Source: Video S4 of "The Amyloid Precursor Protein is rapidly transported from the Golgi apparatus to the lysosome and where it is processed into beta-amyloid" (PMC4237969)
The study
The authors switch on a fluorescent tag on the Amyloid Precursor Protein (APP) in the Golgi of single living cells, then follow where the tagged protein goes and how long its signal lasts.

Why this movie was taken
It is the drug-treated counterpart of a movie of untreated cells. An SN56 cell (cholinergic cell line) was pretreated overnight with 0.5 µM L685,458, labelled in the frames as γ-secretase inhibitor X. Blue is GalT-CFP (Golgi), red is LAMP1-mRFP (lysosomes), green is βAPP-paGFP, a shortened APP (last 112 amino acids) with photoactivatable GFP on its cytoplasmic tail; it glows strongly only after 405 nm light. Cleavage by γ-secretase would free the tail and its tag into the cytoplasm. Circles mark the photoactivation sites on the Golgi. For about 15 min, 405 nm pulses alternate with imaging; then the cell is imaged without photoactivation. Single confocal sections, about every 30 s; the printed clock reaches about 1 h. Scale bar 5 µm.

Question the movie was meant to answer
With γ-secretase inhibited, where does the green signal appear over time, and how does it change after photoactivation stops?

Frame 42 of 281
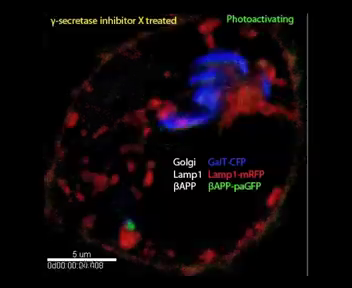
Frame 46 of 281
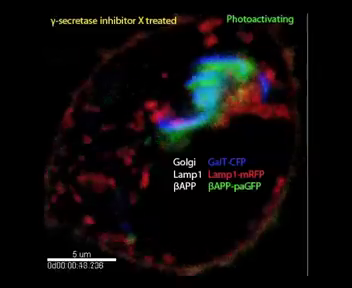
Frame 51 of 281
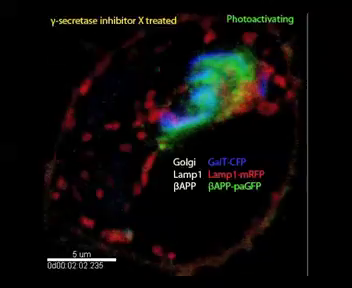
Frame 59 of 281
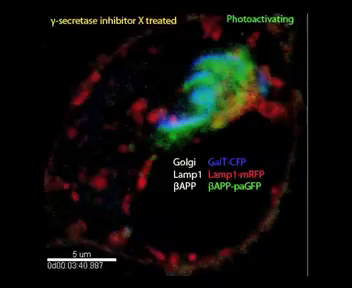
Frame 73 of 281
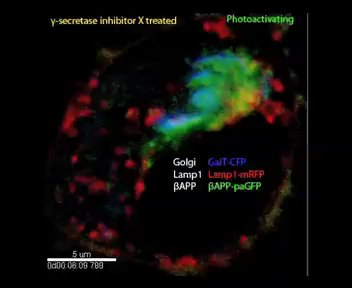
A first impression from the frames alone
The Golgi-side LAMP1 cluster may be trans-Golgi, recycling or late-endosomal membrane and not mature lysosomes. Seen: the cluster is a continuous, grainy LAMP1 cloud, unlike the compact bodies elsewhere. It shows weak APP overlap by 48 s and strong overlap within minutes, while compact LAMP1 bodies touching it stay nearly APP-free. It then keeps APP for 45 min. Known: LAMP1 also marks late endosomes and its own biosynthetic route, so LAMP1 alone does not prove a degradative lysosome. Inference: the fast 'lysosomal' arrival may partly be APP entering, or being lit in, a non-degradative compartment shared with new LAMP1. That would change the reading of rapid Golgi-to-lysosome transport.

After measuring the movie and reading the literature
In one cell, APP fills Golgi-side LAMP1 first
In one inhibitor-treated cell, the Alzheimer precursor protein lit in the Golgi fills one diffuse patch of "lysosome-marker" membrane within about four minutes, while compact marker-positive bodies at matched distance get little for about 11 minutes; what the patch is was not tested.

What decides the question is missing: no trans-Golgi, recycling, Rab7, acidity or cathepsin probe was imaged with this cluster, and there is no 3D view. Its identity is untested, and I have no calls left for further measurements.

What is seen comes from one cell. Beside the Golgi lies a LAMP1 cloud, about 6-11 um2 as thresholded, with roughly half the local contrast of compact LAMP1 bodies in 10 of 10 frames. Its green/red ratio climbs from 0.18 before activation to 0.75 at two minutes and about 1.0 by four. At 8-16 px from the lit Golgi, green at two minutes is 104 in the cloud and 17 in left-hand compact bodies; at 11 min 139 against 35 and 14. Peripheral bodies stay at baseline during the pulse.

Blurred Golgi does not explain this well: the cloud's CFP is at bleed-through level for two minutes, its gain relative to the Golgi rises from 0.2 to 1, and non-LAMP1 pixels 12-20 px out stay dark. Several measurements weaken the case. The cloud fills near-side first. Its blue later rises to 31-36. My first mask drifted toward the Golgi. Compact bodies within 8 px do gain green, comparable with halo. The right-hand group fluctuates between 0.24 and 0.57 at frames 106-133.

In 3 of 3 other transport-intact movies, LAMP1 near the Golgi is labelled first; untreated S3 is cleanest, chloroquine graded, and the Swedish cell has strong halo. In 2 of 2 blocked movies the rise is slower, not absent: nocodazole 6-12 px goes from 16 to 23 by 8 min and 34 by 12 min, against 73 by 9.6 min untreated. Neither tests diffuse against compact LAMP1, and the nocodazole cell has no comparable cloud.

Late orange colour in the right-edge group suggests later arrival, but bodies were not tracked. Retention is uninformative: gamma-secretase is inhibited and the Golgi fades at least as fast.

The authors already report fast overlap and answer the endosome objection with Rab5/Rab9, inhibitors and AP-3; Fig S3 shows a similar layout in another cell. Newer LAMP1 work shows non-acidic LAMP1 vesicles, so the caution is known. What remains is a spatial qualification: early overlap here is largely juxta-Golgi. An ordinary perinuclear late-endosome/lysosome cluster is still the likelier identity.

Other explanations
1) Ordinary perinuclear late endosomes/lysosomes, nearest and first reached (about 60%). For: position, AP-3 dependence, inhibitor effects. Against: compact bodies at equal distance stay low in 1 of 1 cell tested; they may lie on the cis/lateral side or off tracks, so not decisive.
2) TGN / recycling / LAMP carriers (about 25%). No marker tested.
3) Out-of-focus Golgi or pixel bleed (about 15% as main cause). Against: yellow rather than cyan, rising ratio, dark non-LAMP1 pixels 12-20 px out. For: near-first gradient, late blue rise, halo of 33-43 at 1-6 px.
4) Direct 405 nm activation in the cluster (about 10% contribution). Against: Golgi fragment dark for 2 min; nocodazole near-Golgi LAMP1 low for 8 min. For: that fragment later reaches 61-69, nocodazole 6-12 px reaches 34 by 12:20, and the nocodazole cell has no comparable diffuse cluster.
5) Overexpressed LAMP1-mRFP in its own biosynthetic route: part of rival 2; cycloheximide chase untested.

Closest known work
Nearest: PMC4237969 (source, opened): same movie and assay; already reports fast overlap and discusses the endosome objection. Left as new: only the measured split between one diffuse juxta-Golgi cloud and compact bodies at matched distance (1 cell), and the near-first distance profile (3 of 3 further transport-intact movies).
PMC5077117 (passages opened): same group and assay, 29.6% in LAMP1; says nocodazole block excludes accidental irradiation and that the small carriers cannot be resolved. Keeps the lysosome reading.
PMC13193097 (passages opened): new LAMP1, released from the ER, leaves the Golgi in tubules, goes largely via the surface, meets acidic, cathepsin-active lysosomes by 90-120 min after biotin (clock starts at the ER, not the Golgi). Same marker caution; HeLa, no APP.
PMC11868546 (passages opened): new LAMPs associate with TGN, AP-1/3/4 and Rab11-recycling proteins before lysosomes; no APP photoactivation in the passages read. Its reference Cheng 2018 (PMC6123004) could not be opened, title only.
PMC9352552 (passages opened): APP leaves the TGN by AP-1; no mu3 (AP-3) binding in yeast two-hybrid; conflicts with the source route.
PMC11809577: abstract only.

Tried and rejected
Bleed/halo, fixed optical overlap, clipping, red-to-green baseline, repeated frames and distance as sole cause were tested and do not explain the main contrast, though halo matters within 6 px and blue rises late. Fading comparison was uninformative. Dropped: the unqualified statement that blocked movies lack the rise (they rise by 12 min), and "passes APP on" as a finding. Not done: body tracking, matched-distance test in other movies, movies S8 and S10.

